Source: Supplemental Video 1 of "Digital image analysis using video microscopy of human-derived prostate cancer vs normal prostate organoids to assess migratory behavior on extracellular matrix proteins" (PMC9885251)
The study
The authors grow organoids from needle cores of human prostate (tumor and matched normal regions of surgically removed glands), place them on dishes coated with one of two laminins, and film them live. Outlines are turned into binary masks and their circularity is measured over time. The cell types within the organoids were not confirmed.

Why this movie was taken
It is the representative example of an organoid from normal tissue on Laminin-332, a matrix protein normally secreted by prostate basal epithelial cells. It was released from Matrigel and plated on a coated glass-bottom dish at 37°C, 5% CO2. Single grayscale panel, apparently transmitted light, with no fluorescent marker. The printed clock runs from 0.0 to 44.0 hr over 89 frames, so about 0.5 hr per frame (the methods state hourly images for up to 24 hr). Scale bar 100 µm.

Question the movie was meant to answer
How does a normal-derived organoid behave on this substrate over time, in shape and position?

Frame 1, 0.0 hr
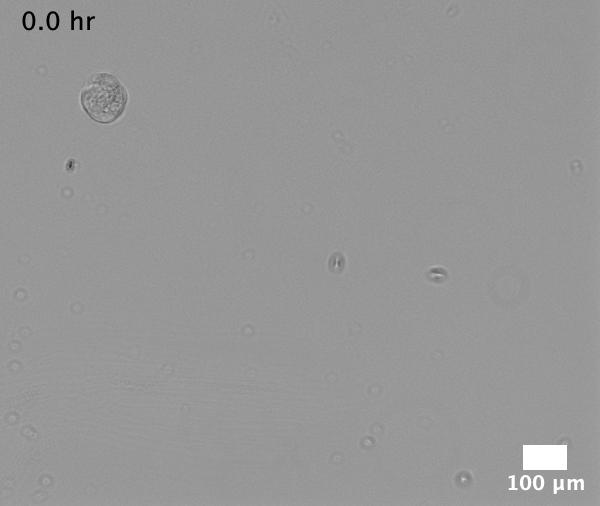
A normal-derived prostate organoid is a cohesive cluster of epithelial cells, and here it has just been moved from surrounding Matrigel to a flat coat of laminin-332. In the gland, basal cells secrete this laminin into the basement membrane and hold it through integrins: α6β4, which builds stable hemidesmosomes linked to keratin, and α3β1, which couples to actin and supports spreading and migration. Cadherin junctions bind the cells to one another. Whether this organoid contains basal cells, luminal cells or both was not confirmed, and none of these molecules is labelled. The film tests how the cluster balances cell–cell cohesion against pull from the substrate: it could stay round, flatten into a sheet, shed single cells or travel as a unit.

At the start, cohesion and cortical tension seem to dominate. The organoid is a compact, nearly round body about 110 µm across, with a smooth, continuous border and a granular interior of packed cells in which no clear lumen can be made out. No lamellipodia or spread cells extend from its edge, so it has probably only settled or attached weakly. The matrix around it is open, with no other organoid nearby to collide with.

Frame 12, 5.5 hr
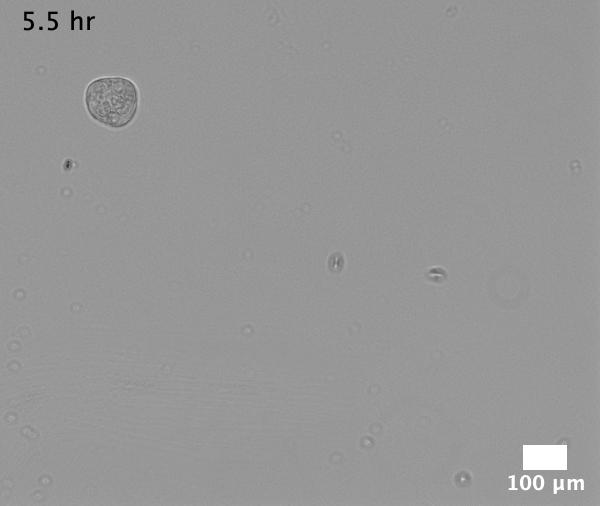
The organoid is mechanically active but stays a single unit: its cells keep remodelling the cluster without spreading onto the laminin. Its outline bulges to one side at 1 hr, turns lumpy by 3 hr and is a smooth, blunt-cornered form at 5.5 hr, while the internal texture is rearranged between frames only half an hour apart. Cells are probably changing places, or the whole cluster is turning, driven by actomyosin contraction while cell–cell junctions hold. Half-hour sampling is too coarse to follow individual cells and decide.

Relative to nearby fixed specks, the organoid has shifted only about 20 µm, mostly in the first 3.5 hours. It could be crawling on weak integrin contacts or rolling over them. No lamellipodia or escaping cells appear, and its width stays near 110–120 µm, so cohesion still outweighs pull from the substrate. This weakens the idea of a merely settled, passive body, though firm attachment is not shown.

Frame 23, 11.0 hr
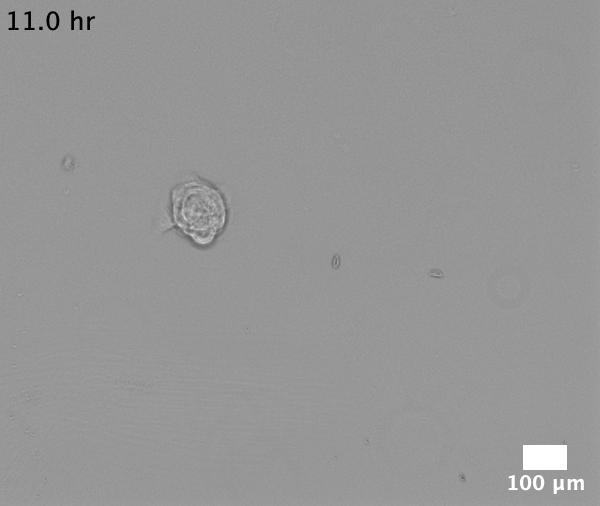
The organoid has switched from remodelling in place to travelling as a unit, and now shows its first outward extensions. It moved about 320 µm in 5.5 hours: roughly 20 µm per hour until 7.5 hr, then in bursts. It covered about 110 µm between 8 and 8.5 hr, slowed to about 25 µm by 9 hr, made about 65 µm in each half hour from 9.5 to 10.5 hr, and had almost stopped by 11 hr. Rounded lobes start to bulge at 8.5 hr and a deep cleft opens at 9 hr, after the fastest stretch. Cells are probably contracting and swapping places as the cluster slows.

No broad lamellipodium leads the way, and a peak above 200 µm per hour is fast for epithelial crawling. Loosely held rolling, or partly passive drift, is therefore as plausible as integrin-driven traction.

At 10 hr thin strands extend from opposite flanks, one about 90 µm long, and by 11 hr a short one remains on one side. They are probably cell protrusions or retraction fibres, though residual Matrigel strands are possible. The cluster keeps its pace for half an hour after they appear and stalls only by 11 hr, so firmer attachment is possible but not shown. The cells remain together; the ringed interior at 11 hr partly reflects refocusing, so it does not establish a lumen.

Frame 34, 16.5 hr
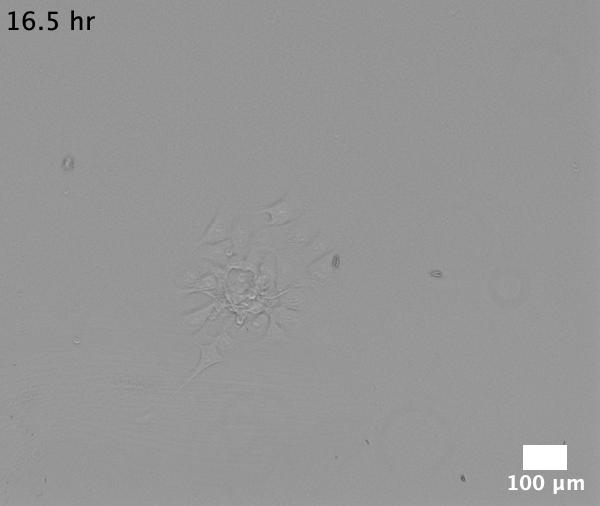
The organoid has now spread: pull from the laminin is overcoming cell–cell cohesion, and the round cluster is emptying into a flat, loosely connected outgrowth. Thin lamellae appear at its margin by 12–13 hr, a spindle-shaped cell reaches out by 13.5 hr, and by 15.5 hr flattened cells radiate all around. At 16.5 hr the outgrowth spans roughly 340 by 430 µm around a core shrunken to about 80–90 µm, and the outermost cells look nearly separate. Division could hardly supply this in five hours; existing cells are flattening and crawling out, probably by integrin α3β1 signalling to Rac-driven actin protrusion.

This supports reading the earlier strands as cell protrusions. The core still moves about 200 µm, slowest around 13–14 hr and faster again after 15.5 hr, leaving some spread cells behind. Traction from attached cells now probably tows it, making rolling or drift less likely.

The spindle cell's body draws back toward the core at 15.5 hr. At 16 hr a small flat patch lies almost 200 µm beyond the outgrowth on that side, with no visible shaft to it. It could be the cell's foot on a tether too thin to see, or a detached piece, so full dispersal is unproven.

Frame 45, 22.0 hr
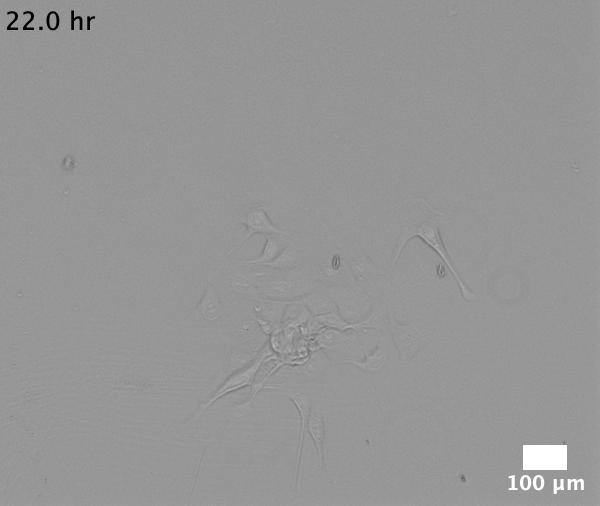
Some cells have now broken away, at least visibly, while a core of roughly 100 µm stays together and gets no smaller. At 22 hr the outgrowth spans roughly 600 µm, and a spindle-shaped cell lies almost 400 µm from the core with no visible link to it. Outer cells have gone from broad and flat to long and polarised, several joined end to end by thin strands at 20–21 hr. Some junctions or tethers therefore probably still transmit force. The isolated flat patch outside the outgrowth is joined to a spindle cell by a long, thin shaft at 17.5 hr, which suggests that such tethers can be present without being visible.

The core's path looks like a tug-of-war. It moves about 200 µm toward one flank by 19 hr, then turns back by about 100 µm as outgrowths pull on both sides, and by 22 hr reverses again. Changing direction this way supports competing traction over drift, with actomyosin pulling on integrin contacts.

One outer cell draws in its body at 18.5 hr, becomes a sphere at 19 hr and is followed at 20 hr by two small cells side by side, probably a division. At 21 hr an outlying spread cell becomes two adjoining rounded bodies of unequal size with a long process. By 21.5 hr one spread cell occupies that site, the one that becomes the isolated spindle, so brief contraction with a bleb fits better than division.

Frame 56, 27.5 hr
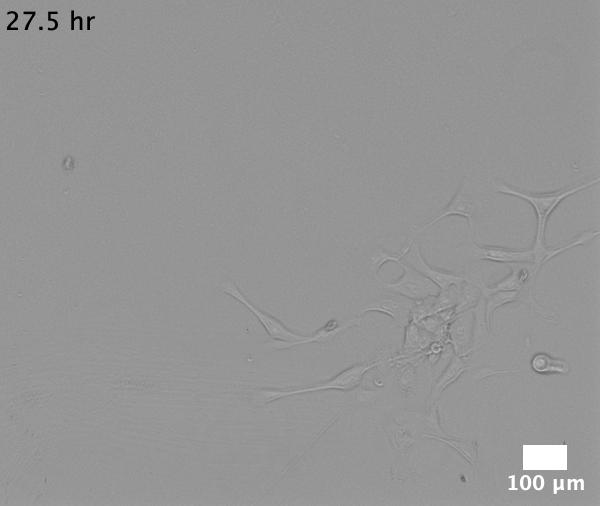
The spread cells now pull on one another as a connected network, and the remaining core travels with them. The isolated spindle cell puts out three long arms by 23–23.5 hr. At 24 hr a strand from the core region reaches it, so separation from the cluster was reversible for this cell. By 27.5 hr multipolar cells are linked end to end across more than 850 µm.

The core moves about 300 µm toward that flank in bursts: nearly 150 µm by 23 hr, a stall from 25 to 26.5 hr, then movement again. Uneven pulling through the network would explain this. Traction has direct support: two specks that had lain still are displaced once cells touch them, one carried over 150 µm after 25.5 hr.

By 27.5 hr the core is looser and more angular, its cells probably stretched by their neighbours. Two cells round up briefly. One is a sphere against the core at 23.5 hr and is no longer rounded at 24 hr; the other, beyond the core, is still elongated at 27 hr and a sphere with a short stub at 27.5 hr. Mitotic rounding or contraction could explain both, and no division is visible.

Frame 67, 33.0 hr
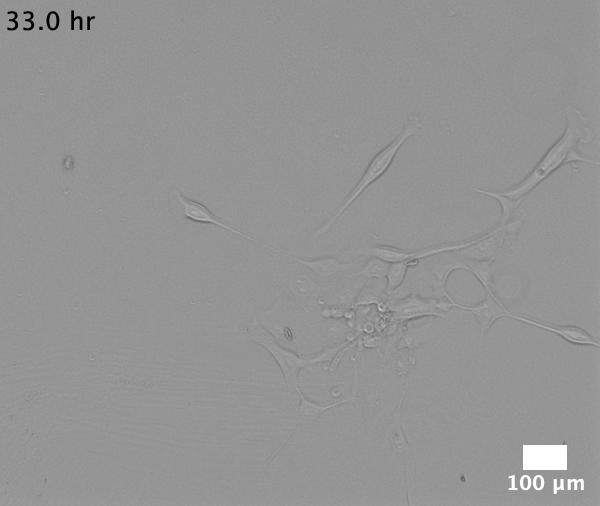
The network is still pulling the core about, and one of its main arms gives way. At 29 hr a large multipolar cell still ties the core's side to the far flank; at 29.5 hr this arm has collapsed into a shortened cell and a chain of bright, rounded bodies, one oval cell remains rounded at 30 hr, and it has respread with a broad lamella by 30.5 hr. Loss of grip followed by actomyosin recoil and blebbing would explain this.

The core reverses, moving about 160 µm away from that flank by 29.5 hr, mostly before the collapse. It pauses, drifts another 100 µm by 32 hr, then returns about 75 µm by 33 hr. A speck among the cells on one side shifts a similar distance with that last move, while specks on bare laminin stay still, which fits force passing through linked cells. Concave cell edges bordering a nearly round gap of about 90 µm also suggest tension.

The core shrinks from a loose 115 µm to about 80 µm, with small round bodies in and beside it. These could be rounded, poorly attached cells or dying fragments; nothing labels death.

The cell that was a sphere at 27.5 hr is a single elongated cell again by 28 hr, which favours contraction over division. Two adjoining rounded bodies sit against the core at 28 hr and flatten by 28.5 hr; whether they are daughters is unresolved. By 33 hr one spindle cell has no visible link, while another trails a long process toward the network.

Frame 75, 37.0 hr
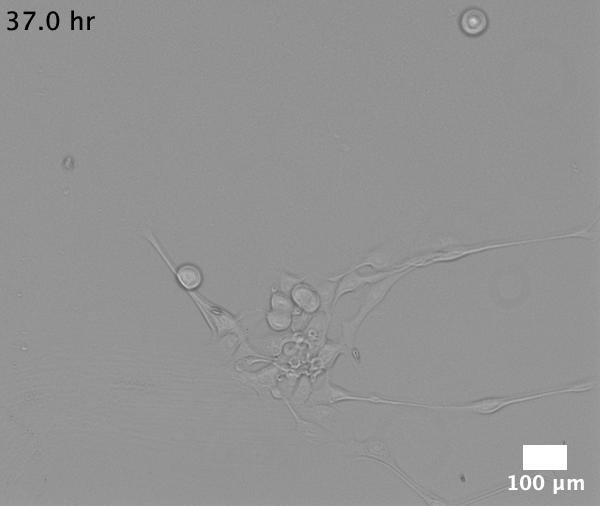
Several well-spread cells now round up almost together, while the network hauls the core about 180 µm back toward the flank it had left, mostly after 34.5 hr. Specks riding on cells at either side travel the same way, about 170 and 240 µm, while those on bare laminin stay put, so the linked cells and core are shifting together.

Beside the core, faint, flat cells at 35.5 hr become two large, rounded bodies by 36.5 hr. At 37 hr there are three: two adjoin closely, probably just-divided daughters, next to an oval one. Mitotic rounding fits: cells loosen integrin adhesions and stiffen their actomyosin cortex. Contraction or detachment of a neighbour remains possible, since no chromosomes are visible.

The trailing spindle cell lost its link by 34.5 hr, regained contact by 35 hr, shortens on a shared strand by 36.5 hr and is a sphere at 37 hr. It may be entering mitosis or losing its grip on the laminin; one frame cannot decide. Another sphere appears at 35.5 hr near where the free spindle cell's far tip had been; that cell may have recoiled to this anchor, or a loose cell may have settled.

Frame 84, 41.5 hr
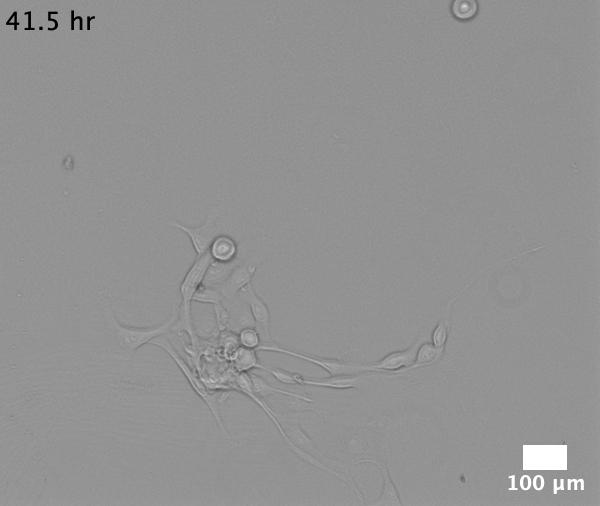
The network is pulling itself in on one side and reaching out on the other. The two long arms lose their far hold: the longer draws back, swings sideways after 40 hr and ends as three shortened cells trailing a thin strand, probably a retraction fibre. The core moves about 150 µm away from these arms by 39 hr, stalls or slips back slightly, then advances again by 41 hr. New flattened and elongated cells anchor that leading flank. Actomyosin contraction against unequal integrin grip would explain this, since specks on bare laminin stay still.

The rounded cells beside the core begin to flatten at 37.5 hr and are flat again by 38 hr. This brief rounding fits mitosis, though daughters cannot be counted reliably. By contrast, the sphere on the trailing strand and the more distant sphere stay undivided for at least 4.5 hr, so mitosis is unlikely for either; the strand-borne one may be poorly attached or dying. Two bodies newly rounded beside the core at 41–41.5 hr remain unresolved.

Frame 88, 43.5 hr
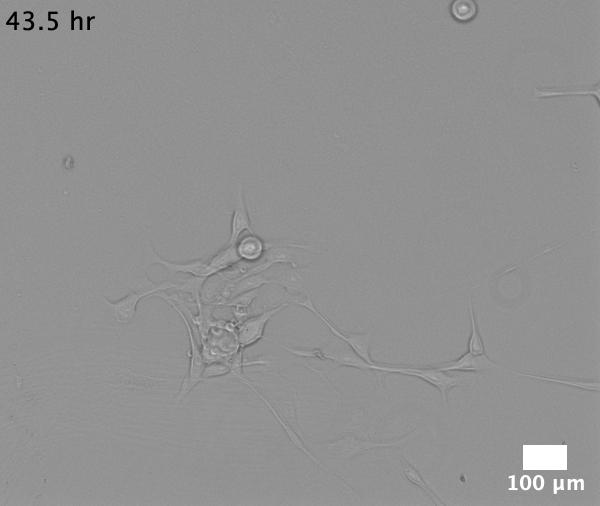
The network is still swapping contacts instead of settling. The arm that had recoiled respreads: its shortened cells lengthen at 42 hr, and its tip advances more than 200 µm by 43 hr, probably by Rac-driven protrusion on fresh integrin contacts. Its link to the core bows at 42 hr, has no visible connection at 42.5 hr and touches again at 43 hr. At 43.5 hr it runs nearly straight from a bend beside the core, consistent with some renewed tension. Segments of its old strand remain on the laminin, supporting a retraction fibre.

The core drifts only about 45 µm. The two rounded cells beside it flatten or turn angular by 42–43 hr without a clear daughter pair, so brief contraction explains them as well as mitosis. The nearby sphere stays round and is carried about 60 µm with the cells beneath it, behaving like cargo.

An elongated cell beyond the arm at 43.5 hr could be its former leader; another process enters from outside the field, origin unknown.

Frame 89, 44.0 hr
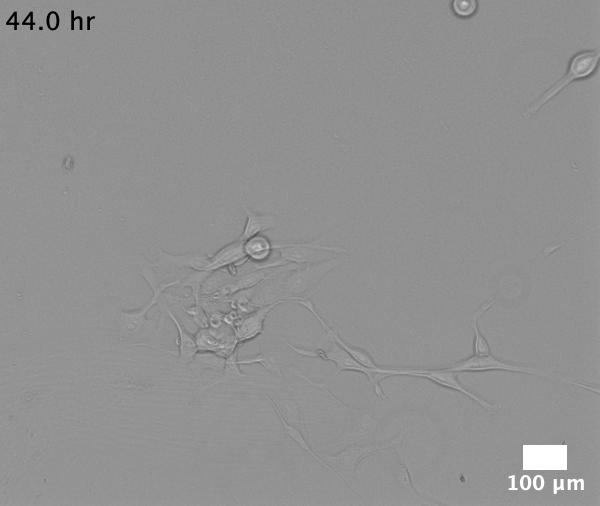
The network is still losing and gaining hold when the film ends. The spindle cell that had been strung to the core's lower flank loses its visible link: its body barely moves, but its near tip now ends about 100 µm short of the core. Release at the core end, probably with the process recoiling, would explain this. Cells beside the core also draw in their feet, one by about 90 µm, while others reach outward near the captured sphere.

The core shifts only about 10 µm but becomes flatter and more angular, with more small round bodies along one side; these could be poorly attached cells, blebs or dying fragments.

Along the long arm, cells extend new processes while the elongated cell beyond withdraws. The process entering from outside belongs to a thick-bodied cell, origin still unknown.

Over 44 hr, this organoid neither stayed round nor settled into a sheet: it became a migratory, reversibly connected network around a small core.

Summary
A prostate organoid stays compact when cell–cell cohesion and cortical tension outweigh the pull of the matrix, and disperses when integrin grip and protrusion win. From 0 to 5.5 hr this normal-derived cluster remodelled almost in place, near 110 µm across. From 7.5 to 11 hr it travelled about 300 µm as a unit, in bursts, by crawling, rolling or partly by drift. Cells spread from 12–13 hr, and by 16.5 hr flattened cells surrounded a core of 80–90 µm. By 22 hr some had visibly separated, but one was relinked at 24 hr. By 27.5 hr elongated cells formed a network over 850 µm wide. The core was then pulled one way and back, and ended about 600 µm from its start. Links broke, recoiled and re-formed until 44 hr. Probable machinery is integrin adhesion, Rac-driven protrusion and actomyosin contraction, with junctions or tethers passing force between cells; none of these is labelled.

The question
The movie answers this clearly for one organoid and only partly for normal organoids on laminin-332. The organoid moved and lost its round shape: compact at 0.0 hr, a radial outgrowth at 16.5 hr, a branched network at 27.5 hr, and still a network around a small core at 41.5 and 44.0 hr. Its path was long but not persistent, with repeated reversals after 19 hr. Once cells scatter, a single outline and its circularity mix spreading, branching and separation. The movie alone cannot show that laminin-332 caused this, or that normal tissue differs from tumor. The study's companion examples show that dispersal is not special to this case. A normal organoid on laminin-511 stays compact until about 18 hr, then spreads as a more cohesive patch. A tumor organoid on laminin-332 is already spreading at 6–8 hr. One example each cannot separate substrate, tissue and chance. Cell identity is also unconfirmed.

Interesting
1. Cells detach, then reconnect (24, 35 and 43 hr). Dispersal may be reversible, with contacts rebuilt by adhesion molecules or simple touching. I am fairly sure of the visible contacts but unsure of their type, since faint tethers can go unseen: a patch that looked isolated at 16 hr was joined by a thin shaft at 17.5 hr. Test: image labelled E-cadherin and membrane, then cut links by laser and measure recoil.

2. The core seems to be towed by outer cells. Reversals, shared movement with attached specks and a link that bowed and then tightened support this; confidence is moderate to high. It would mean that peripheral traction, more than the core's own crawling, sets the path. Test: traction force microscopy, ablation of one arm, and blocking integrin α3 or myosin II.

3. Spreading waits about 12 hr, after the fastest travel. Cells may need to build adhesions, lose residual Matrigel or change from an epithelial to a migratory state. The delay is clear; its cause is a guess. It is not fixed by laminin-332, since the companion tumor organoid spreads sooner on it. Integrin α3β1 is known to drive motility on both laminins in tumor cells [PMC3629153], so the receptor alone need not explain the timing. Test: vary Matrigel removal and laminin density, and follow integrin, keratin 5 and vimentin reporters.

